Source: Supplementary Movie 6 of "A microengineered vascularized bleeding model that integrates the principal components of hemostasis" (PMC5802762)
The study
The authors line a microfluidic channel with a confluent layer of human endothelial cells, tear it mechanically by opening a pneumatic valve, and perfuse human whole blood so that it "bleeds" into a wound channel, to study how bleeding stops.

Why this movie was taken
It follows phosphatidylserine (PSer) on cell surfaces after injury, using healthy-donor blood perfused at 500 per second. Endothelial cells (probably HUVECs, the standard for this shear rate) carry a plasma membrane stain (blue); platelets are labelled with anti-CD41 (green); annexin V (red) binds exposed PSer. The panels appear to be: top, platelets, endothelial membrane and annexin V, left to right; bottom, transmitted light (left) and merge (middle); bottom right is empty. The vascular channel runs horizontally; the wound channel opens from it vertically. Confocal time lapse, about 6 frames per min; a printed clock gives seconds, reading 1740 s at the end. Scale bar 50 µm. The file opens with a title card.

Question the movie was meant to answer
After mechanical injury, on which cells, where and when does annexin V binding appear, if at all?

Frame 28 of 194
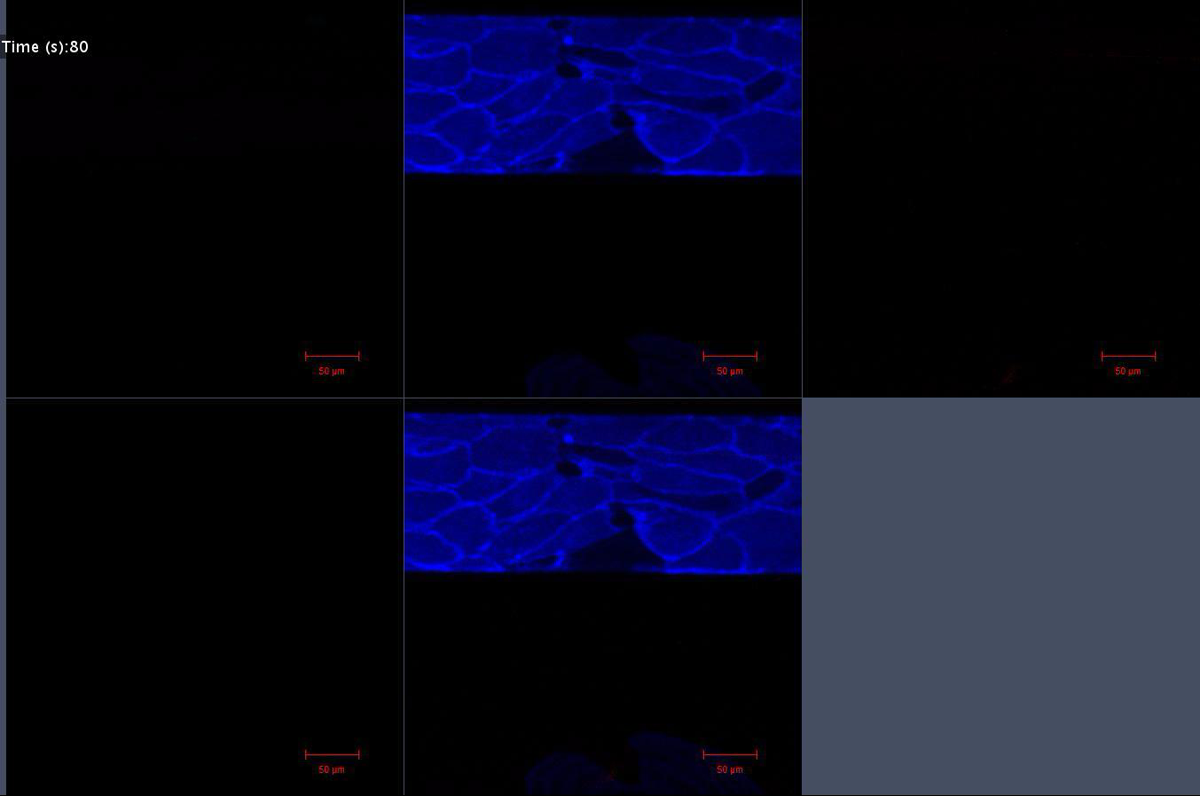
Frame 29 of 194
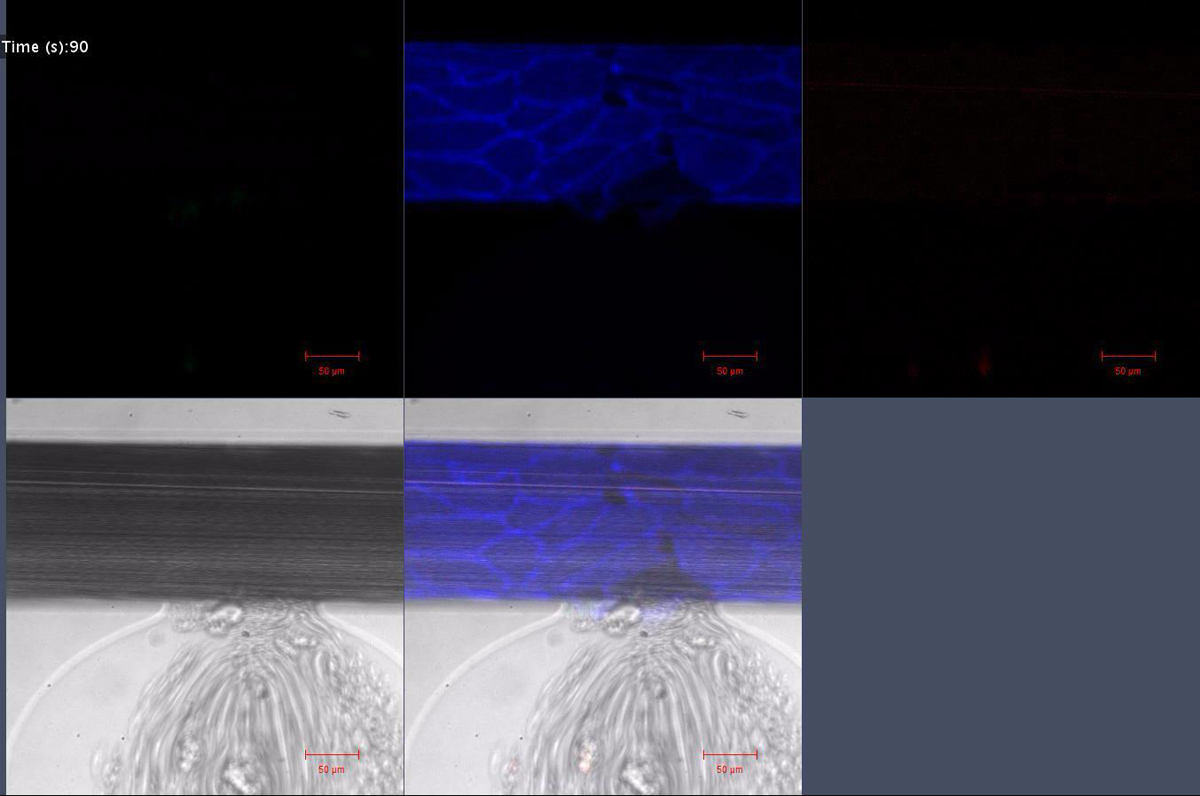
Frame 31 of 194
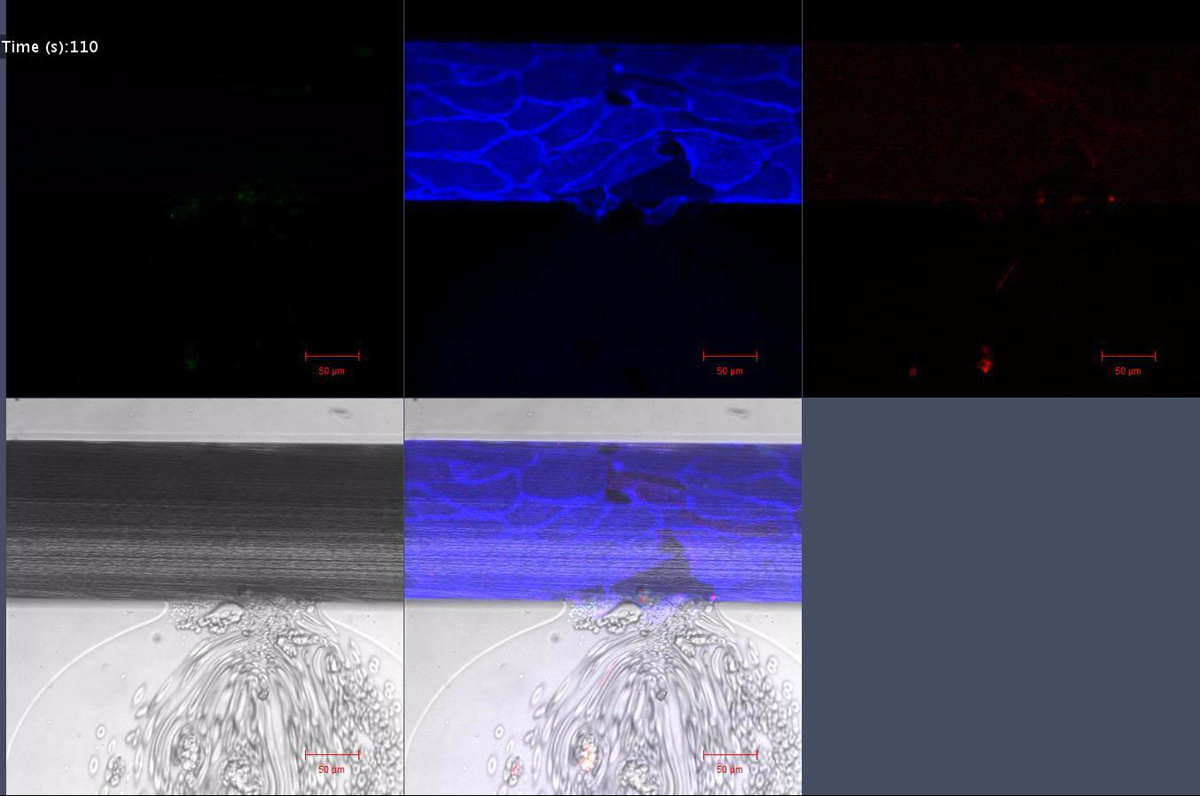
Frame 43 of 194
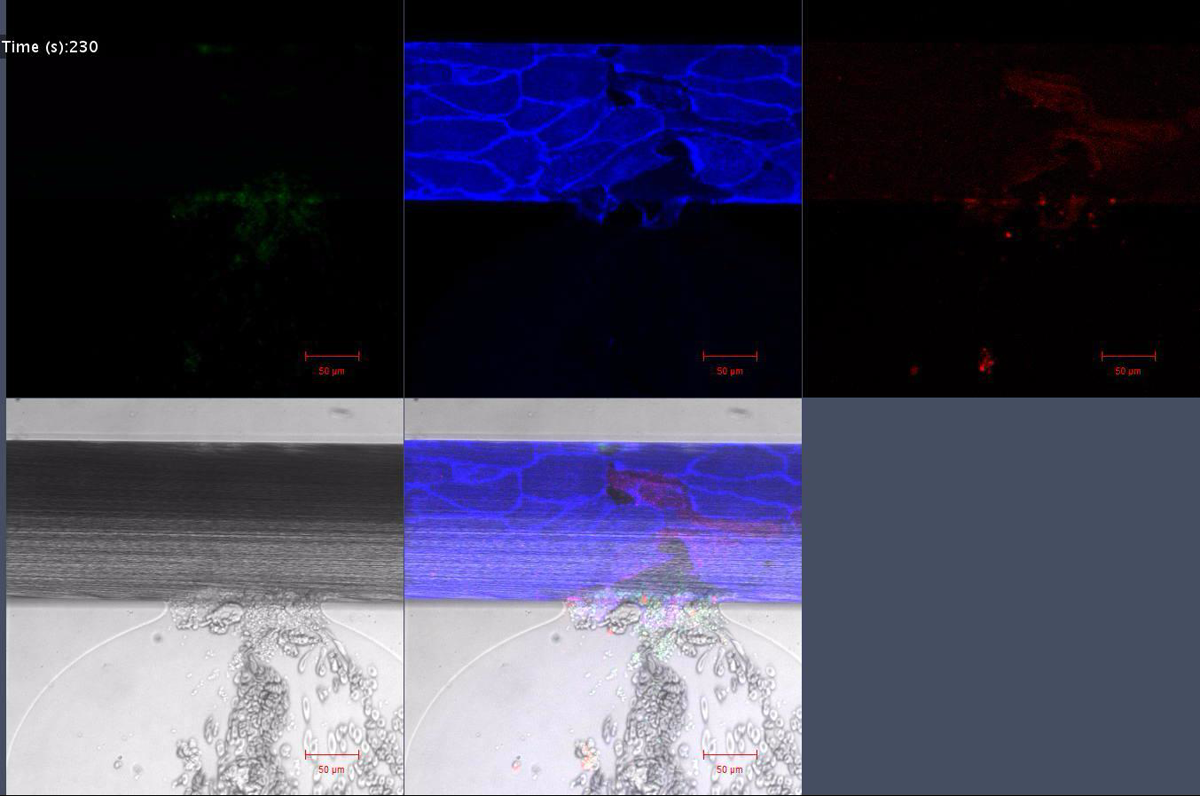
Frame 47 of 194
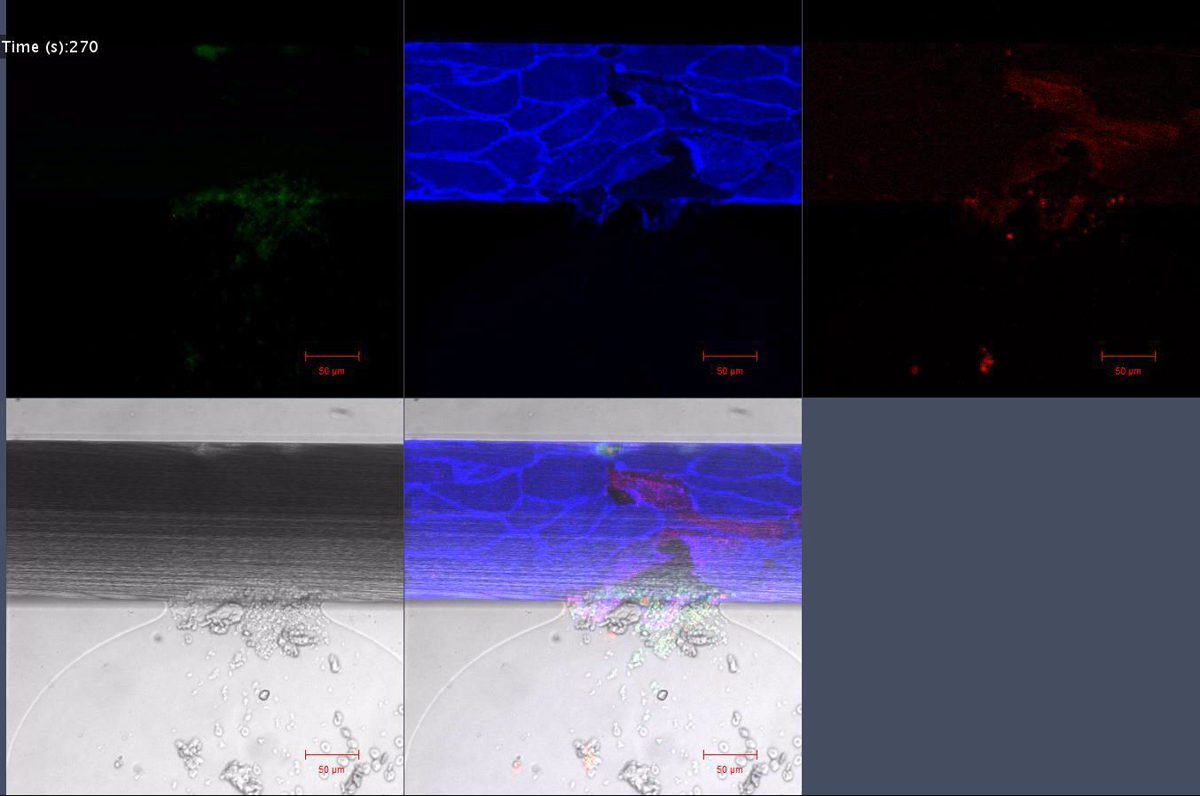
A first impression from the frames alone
Loss of membrane stain at 80 s marks in advance which whole cells will bind annexin V. At 80 s, dark elongated patches mark a few cells deeper in the sheet. The later annexin V map largely falls on these cells, with sharp edges at cell borders, while directly touching neighbours stay at background for 27 min. This suggests that fate was mostly set in the instant of tearing and not relayed by a diffusible signal. The damage is also selective: it reaches tens of micrometres from the gap yet skips closer cells, as if force followed particular junctions. Thinning, partial peeling or rupture could each explain the early stain loss.

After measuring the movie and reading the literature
Early membrane stain loss marks strongest annexin binders
In one recording, two vessel-lining cells away from a tear lost part of their membrane dye within about ten seconds of the tear opening and became the two strongest annexin V binders of 22 cells, but three cells at the edge of the gap kept their dye at first and bound annexin V anyway.

The broad form of the claim fails: early stain loss does not mark every cell that will bind annexin V. Five of 22 scorable cells became positive, and only two of those five had lost stain at 80 s. No lead time can be shown, because the red channel was off at 80 s. The cause was not tested, since there is no dead-cell dye, calcium or force reporter, and there is one recording.

What remains is narrower. At 70 s one cell was already torn from the sheet, while cells deeper in still held full stain. By 80 s parts of three other cells had dropped to 0.59-0.69 of their earlier stain, against a spread of 0.02 among distant cells. The patches keep about twice the stain of a gap and attract almost no platelets, so they are not bare matrix. One partly refills, so some of the darkness is shape or focus.

Two of the three cells stayed in view. They became the two strongest annexin V binders of 22, at 124 and 121 grey levels. Away from the gap edge, 2 of 2 such cells were positive and 0 of 17 others (p=0.006, chosen post hoc). One negative cell about 30 µm from the gap lies nearer than a positive cell about 51 µm away, and that positive cell touches six negative ones. Even spread from the gap does not fit; relay through a chain of cells is less likely but not excluded.

The other three positive cells border the gap. They showed no early loss, yet reached 73, 77 and 19. Across all cells the graded correlation is weak (rho 0.28, p=0.21) and depends on the cut-off. Within one cell annexin V was brightest where stain had gone (rho -0.62); within the other this was not significant. Later stain loss does not track annexin V across cells either (rho -0.28, p=0.21).

Direct mechanical damage is the best reading. Whether annexin V entered ruptured cells or bound scrambled outer membrane is open.

The source paper reports exposure near the wound with falling membrane stain, and Fig. 4 shows the dark, faintly red cells. It does not state the abrupt loss, its link to the strongest binders, or two groups. The nearest paper, a preprint read as an abstract, already confines exposure to the wounded cell. New here are two cells in one recording: a modest lead.

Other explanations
Probabilities overlap, because several can act together.
1. Calcium-activated scrambling on an intact surface of wounded cells: about 0.5. For: 27 min rise; TMEM16 route known in endothelium. Against: nothing decisive; calcium not imaged.
2. Fold, tilt or focus as the whole cause of the patches: about 0.2, and a likely contributor. For: frames 27, 29 and 30 are dim; strip 20 goes 0.59 to 0.82. Against: SD 0.02 at frame 28; a deficit of about 0.2 persists; match to the two strongest cells.
3. Relay from the gap: about 0.15. For: cells 35, 37 and 40 were not marked early; positive cells form a connected chain (cell 20 borders 32, 32 borders 37); cell 40 is late. Against: cell 20, farther off, is detectable first; it touches six negative cells.
4. Exposed matrix in the strips: about 0.05. Against: intermediate stain, strong annexin V, no platelets.
5. Distance from the gap alone: about 0.05. For: rho -0.41, p=0.06, and all three scorable gap-edge cells are positive. Against: nearer negative cells.
6. Bleaching or bleed-through: under 0.03. Loss is local and abrupt.
7. Chance match of two cells: about 0.05 (1/231 if cells were independent, which they are not).

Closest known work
Nearest: PMC13738708 (opened; only abstract and significance were available): single-cell laser injury sends a calcium wave to about 50 cells, yet phosphatidylserine stays on the wounded cell. Same: exposure marks wounded cells and is not relayed. Differs: laser wound, no membrane stain reported there, no tear.
PMC5802762 (source, opened): same recording; exposure near the wound with parallel stain loss; no per-cell link.
PMC10231993 (passages opened): laser-injured arterioles expose phosphatidylserine on the vessel wall, sometimes the opposite wall; TMEM16E contributes. Not cell by cell in the passages read.
PMC10161044 (passages opened): membrane wounding and repair in HUVEC by laser, scraping and beads; no annexin V map of a torn sheet in the passages read.
PMC3411662 (passages opened): annexin V stains permeabilised Leishmania that lack phosphatidylserine, so binding alone does not prove surface exposure.
PMC3167843 (listing only): retraction and tension after denudation of a cell sheet.
Left as new: in one recording, abrupt early stain loss in two cells off the gap edge that became the strongest binders.

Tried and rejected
First per-cell stain ratio failed on missing values; redone in a check. Dark fraction as a graded predictor: not significant at the preset cut-off, and dependent on cut-off and exclusions. Late stain loss (200 s to end) against annexin V over 22 cells: rho -0.28, p=0.21; cells 32, 35, 37 and 40 fall to 0.40-0.47 against 0.62-0.85 in negative cells, but cell 20 (0.68) does not, and cell 40 falls most (0.40) with little annexin V. Within-cell match holds in cell 32, not in cell 20. Cell 28 as a third case: too little in view. Lead time: not testable. Movies 1, 8 and 9: no usable repeat.

